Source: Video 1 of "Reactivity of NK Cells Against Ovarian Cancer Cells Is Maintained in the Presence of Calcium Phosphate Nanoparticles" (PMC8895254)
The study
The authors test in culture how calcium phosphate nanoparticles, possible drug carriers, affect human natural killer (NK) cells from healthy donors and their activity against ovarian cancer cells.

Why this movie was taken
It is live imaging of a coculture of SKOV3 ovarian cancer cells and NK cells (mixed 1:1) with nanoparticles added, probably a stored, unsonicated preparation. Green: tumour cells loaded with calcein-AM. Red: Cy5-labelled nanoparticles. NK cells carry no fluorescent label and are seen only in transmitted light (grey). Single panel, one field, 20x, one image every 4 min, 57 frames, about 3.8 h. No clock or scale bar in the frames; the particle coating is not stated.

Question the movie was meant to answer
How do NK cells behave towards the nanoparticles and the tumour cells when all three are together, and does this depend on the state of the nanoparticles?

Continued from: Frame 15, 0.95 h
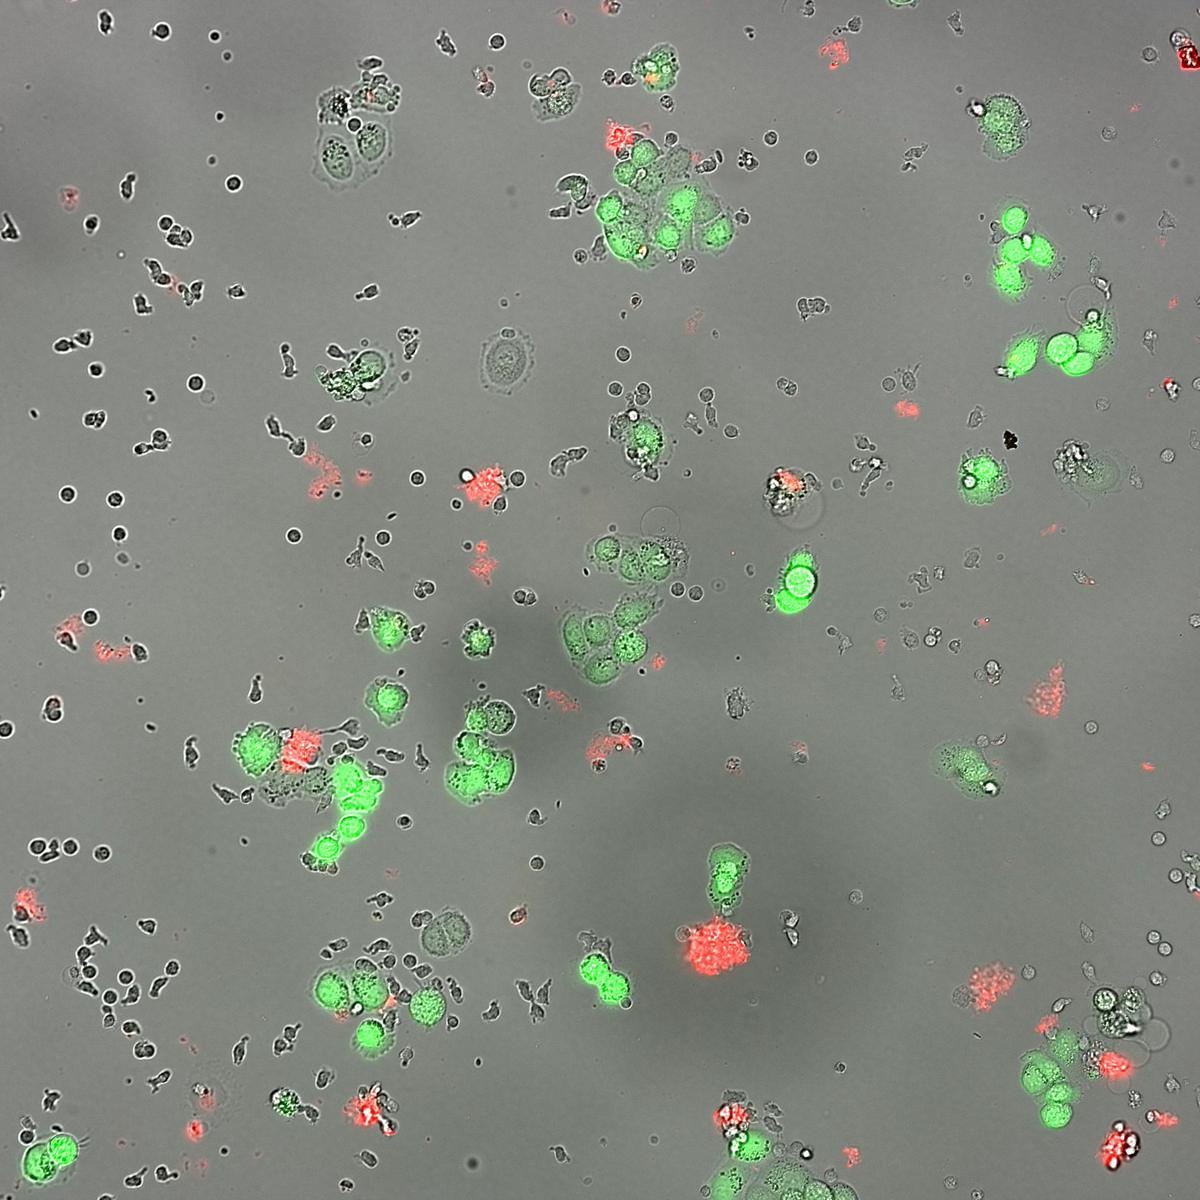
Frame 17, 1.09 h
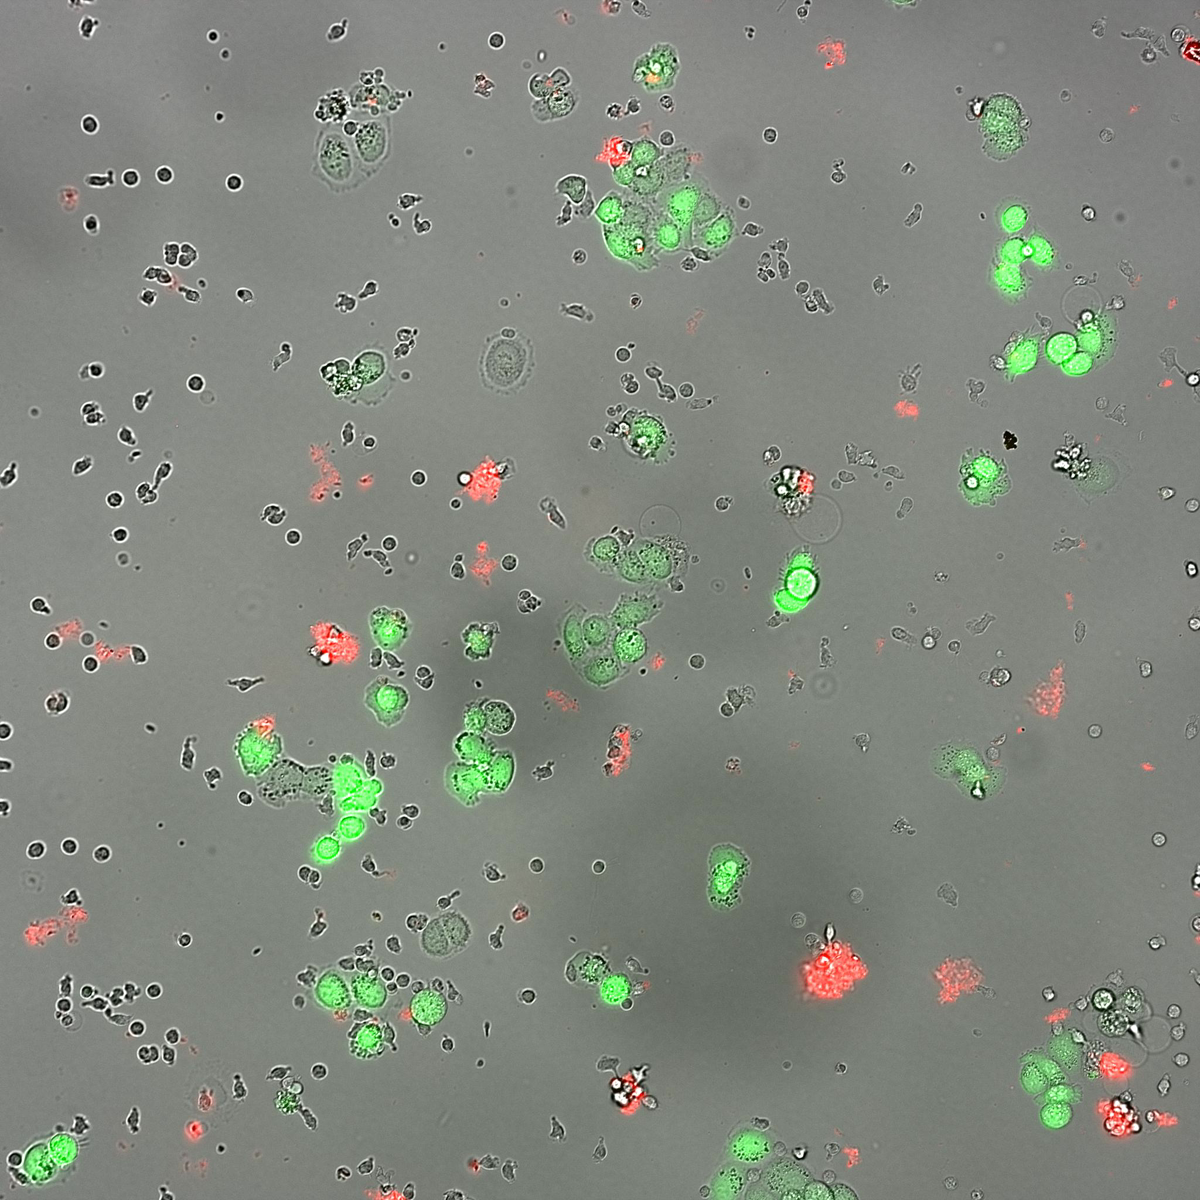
NK cells are pulling hard enough to tear an aggregate. The left clump splits by 1.02 h: a small piece stays stuck to its tumour cell while the larger part moves off, with thin, straight processes stretched from opposite sides. By 1.09 h that part has travelled about four more NK-cell widths, with rounded cells at its edge. This favours adhesion under actomyosin tension over drifting, and the tumour cell left behind stays bright. Another clump leaves the lower tumour group at a similar pace with several NK cells clustered in it, and again its former neighbour keeps calcein.

Killing continues alongside. In the bright pair that the largest clump abandoned, one SKOV3 cell loses most of its dye and turns granular between 1.02 and 1.09 h, with an NK cell at its edge. It is the cell the clump had not overlapped, and the overlapped partner stays bright, so NK attack is far likelier than a particle effect. In the lower-left group, one SKOV3 cell touched by NK cells beads at its surface by 1.02 h while keeping its calcein, as the isolated cell did earlier. The largest clump jumps about seven NK-cell widths, then slows. NK cells sit on its rim before the jump and two lie on its leading side on arrival, so towing is possible, but the pace is fast for crawling and the drive remains uncertain.

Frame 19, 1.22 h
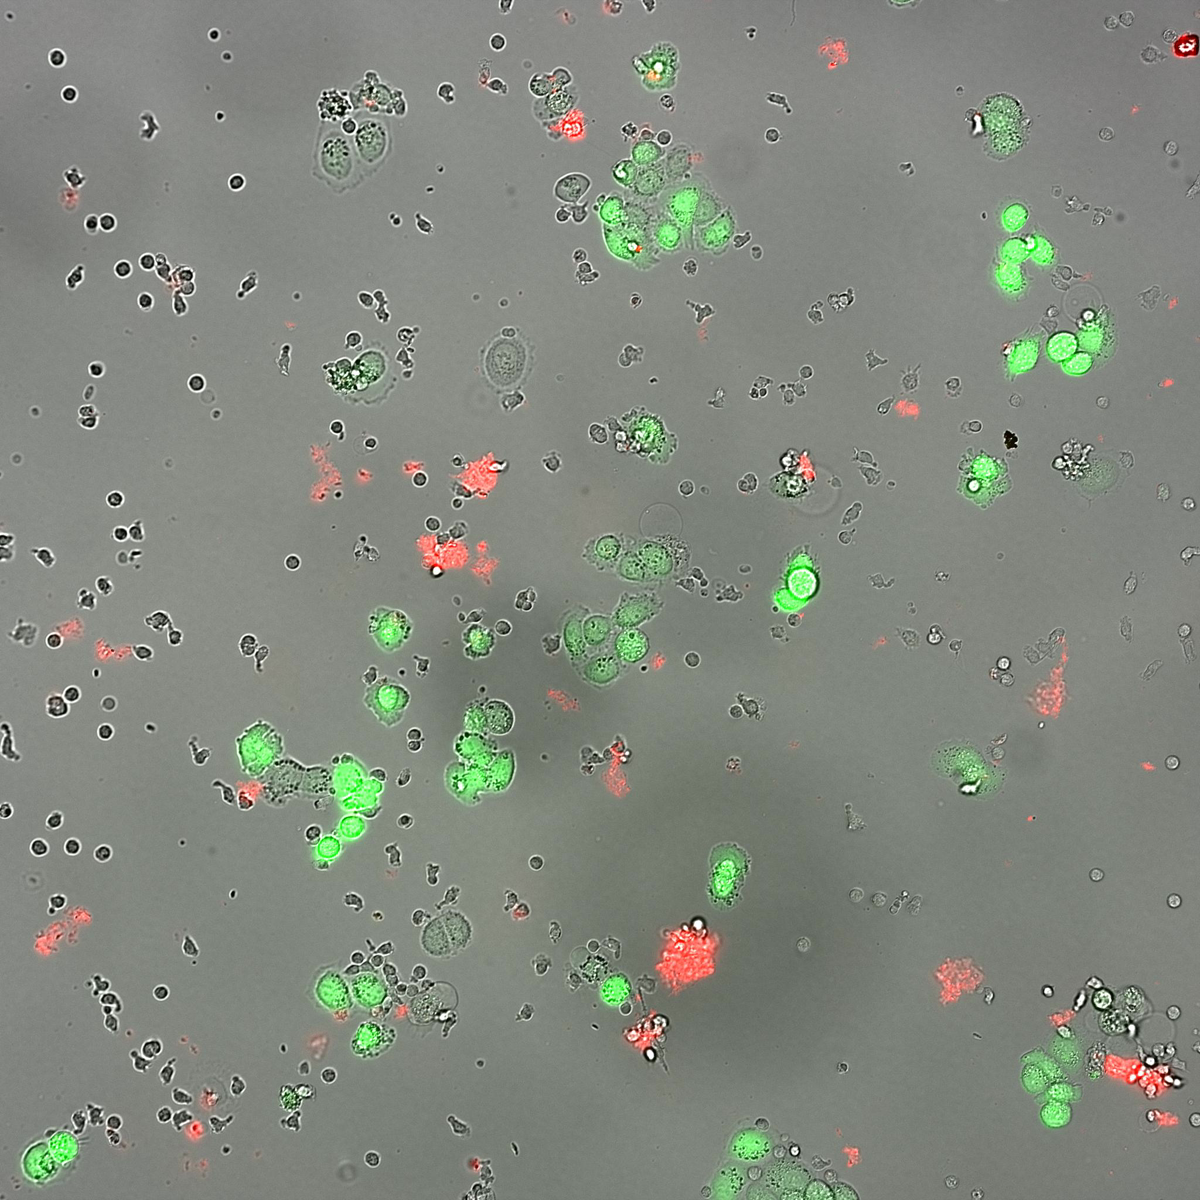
NK cells are now gathering aggregates as well as moving them. The left clump, with NK cells on its edges, advances in two steps and by 1.22 h meets a smaller clump that had stayed put; two lower-right clumps also join by 1.15 h. The clearest sign of pulling is below the abandoned pair: at 1.15 h a thin, straight process links a clump to a cell beside the bright partner, and by 1.22 h the clump has moved up and the link is shorter, as expected if actomyosin contraction reels in an adhered load. The largest clump covers about eight to nine NK-cell widths by 1.15 h, then nearly stops, while round cells close by stay in place, which argues against a general current. NK cells stay on its edge, but not clearly at its front, so its drive remains uncertain.

Killing continues. In the lower-left group, one NK-contacted SKOV3 cell stays bright at 1.15 h, then loses its calcein and blebs by 1.22 h, probably from perforin damage. A small clump abuts this cell, so a particle contribution cannot be ruled out there, but other cells touched by particles stay bright. Another clump slides off its tumour cell, which also keeps its dye.

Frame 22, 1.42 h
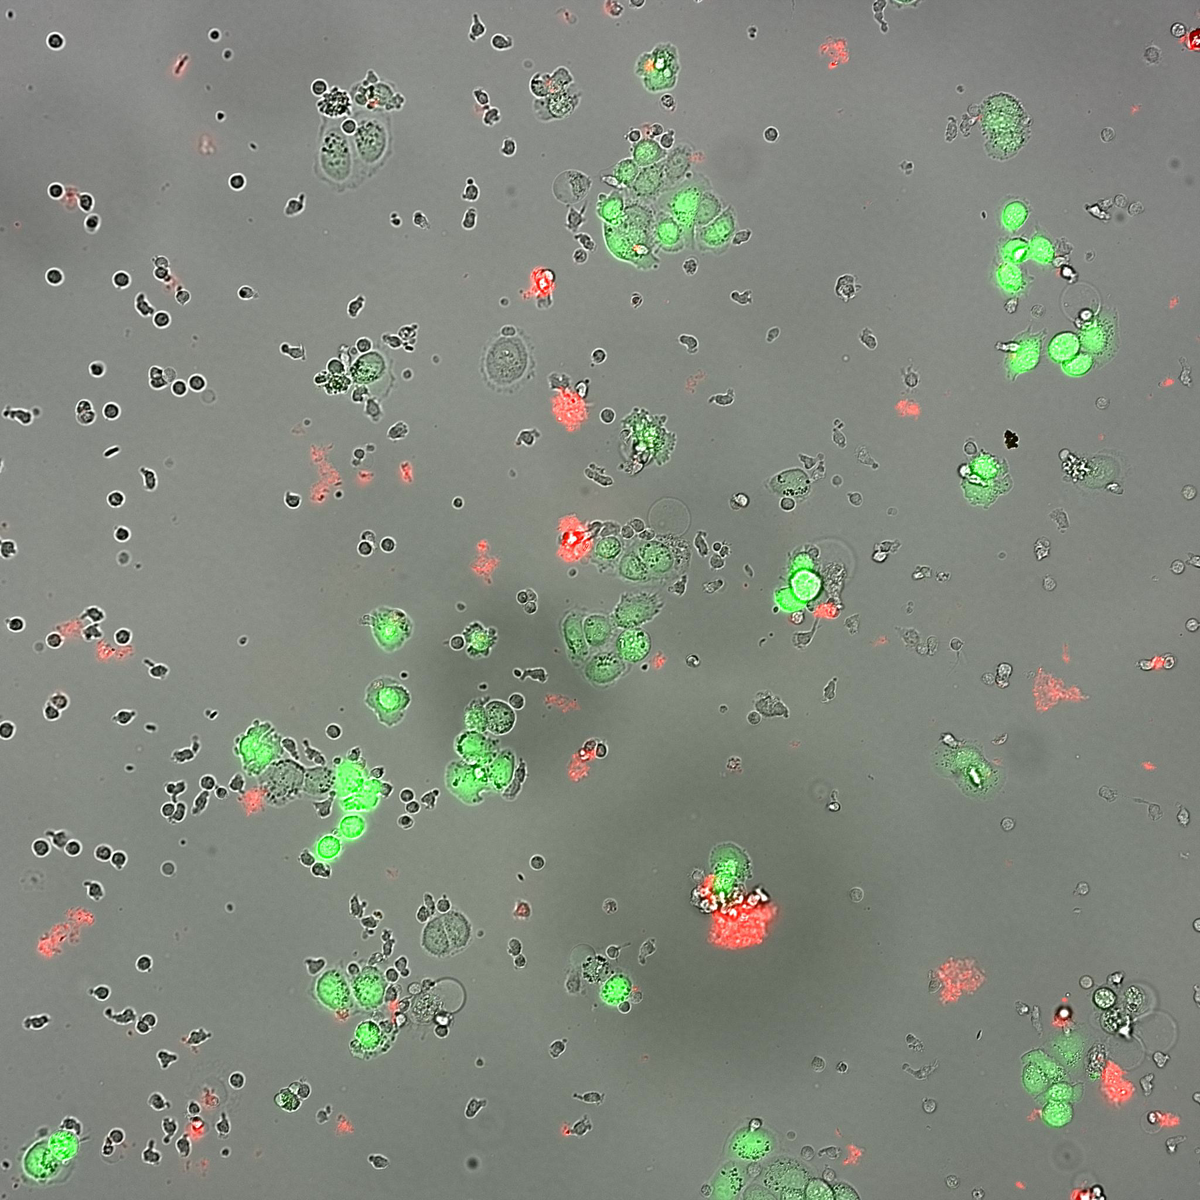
NK cells keep remodelling the aggregates, and movement now tracks NK attachment more clearly. By 1.29 h the NK-laden clump below the abandoned pair has apparently joined the largest one. The combined mass then reaches a spread SKOV3 cell, with the NK cells packed between it and the particles. At lower right the joined clump splits: the part carrying NK cells leaves, while the part without obvious cells stays. The left clump leaves the small stationary clump unchanged, merges with the clump above it by 1.36 h, and by 1.42 h the mass has divided again: one NK-bearing part moves up beside an isolated spread SKOV3 cell, the other ends against the central island.

At 1.29 h a straight thread spans from a tumour group to NK cells on a small clump that has shifted about two NK widths toward the group. The clump stops once the thread vanishes, as expected of a tether under tension.

Near the centre, the granular, calcein-free corpse seen from the start travels with an NK-bearing clump stuck to it. Both leave their dim SKOV3 neighbour and, by 1.42 h, come to lie beside a bright group with the clear bleb still attached. NK cells are therefore probably dragging a dead cell along with the particles. The bright group keeps its dye. One NK-contacted cell above the central island dims, possibly early killing, but no abrupt loss is clear.

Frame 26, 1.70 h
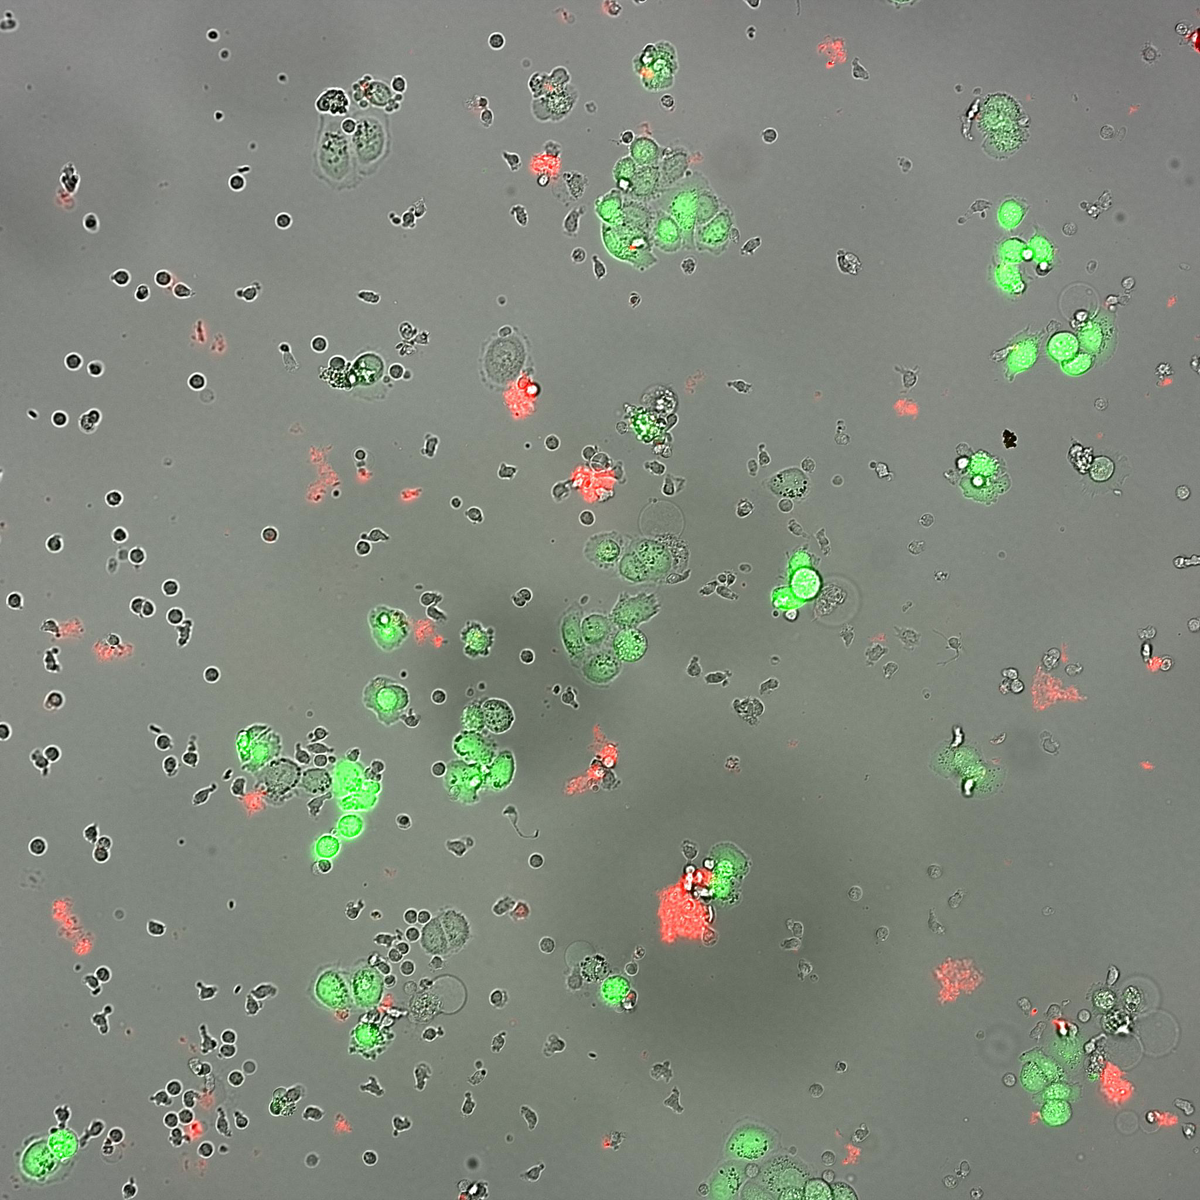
NK cells are now sweeping aggregates together. The clump that left the bright pair covers about six or seven NK-cell widths by 1.49 h with NK cells beside it, meets a small clump at the lower central tumour group by 1.56 h, then gathers a second by 1.63 h and a third by 1.70 h. The small clumps vanish from their places as it passes, so adhesive pick-up is likelier than settling. NK cells also pull the clump off the central island, and another reverses away from a spread SKOV3 cell toward the upper island.

The largest clump rests, then swings around its tumour cell between 1.56 and 1.63 h, still held by the NK cells packed between them, probably an anchored pivot.

Contacted tumour cells keep their calcein, and no abrupt new loss is clear. One already granular, NK-surrounded SKOV3 cell above the central island becomes compact and lumpy, and a dim spread cell at right retracts; both are probably dying.

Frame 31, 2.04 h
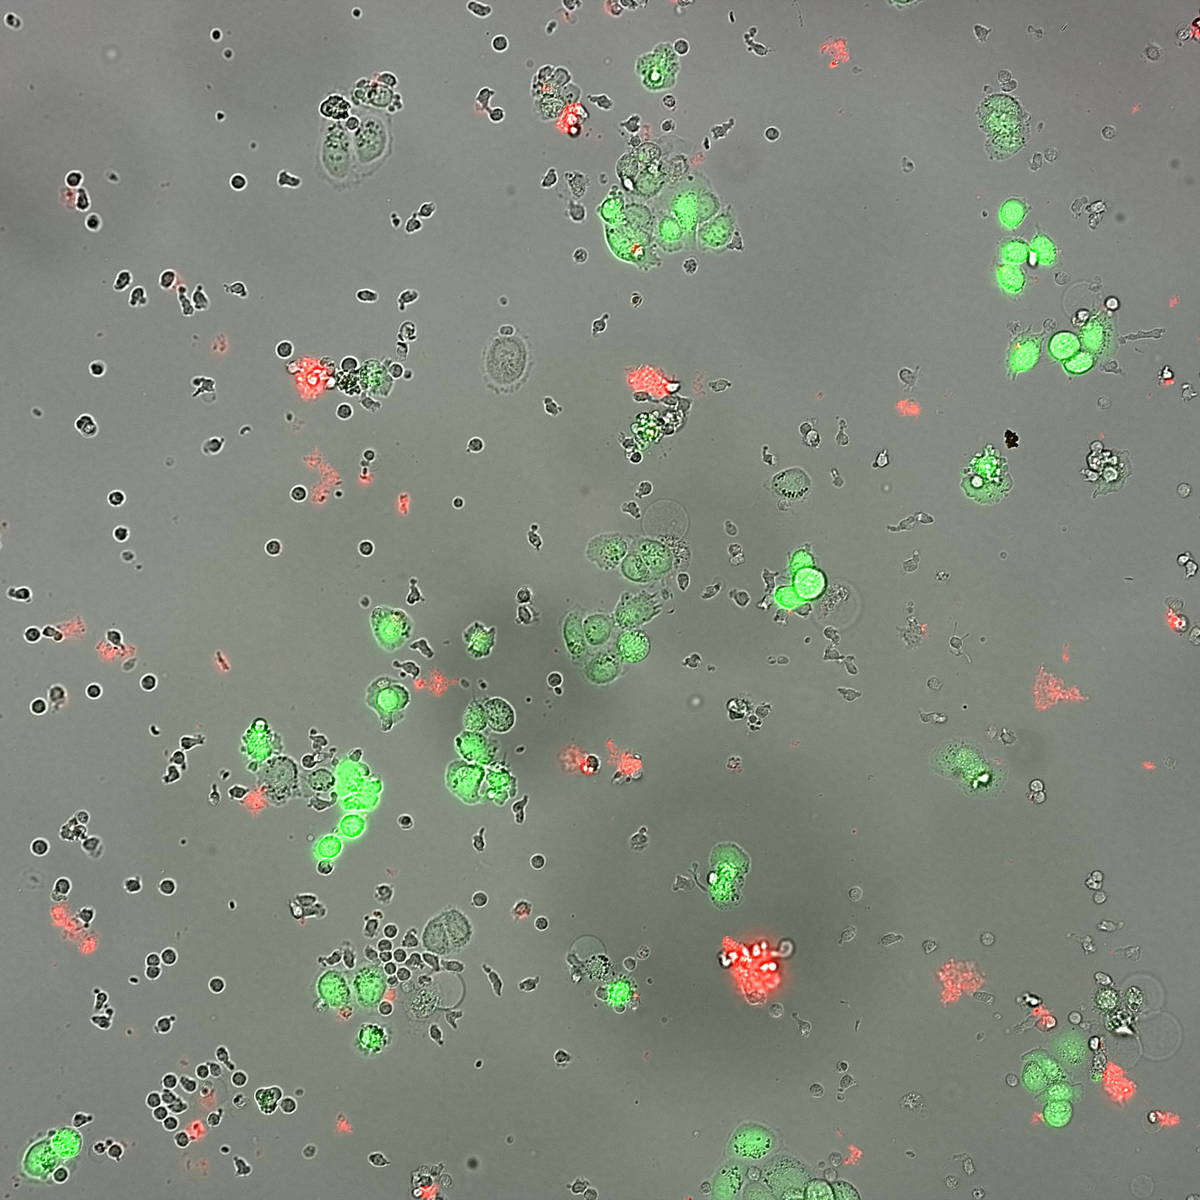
NK cells keep hauling aggregates and also let go of some. The largest clump swings under its tumour cell while packed NK cells bridge the two. The bridge disappears around 1.97 h, and by 2.04 h the clump, now rounder with NK cells on its rim, has moved away. The tumour cell keeps its calcein, so prolonged contact has not visibly breached it. Nearer the centre, an NK-laden clump travels about eight NK-cell widths per four minutes between 1.76 and 1.90 h, then slows toward a dim, granular SKOV3 cell. That is fast for crawling, so flow may assist. The swept-up aggregate at lower centre separates, closes up and separates again, each final piece carrying NK cells, probably a tug-of-war.

Several clumps without obvious NK cells stay put.

Killing continues: NK-contacted cells at the top of the upper island lose calcein. One lower-central SKOV3 cell shrinks and blebs while retaining dye, suggesting apoptosis with its membrane still intact, possibly granzyme-driven.

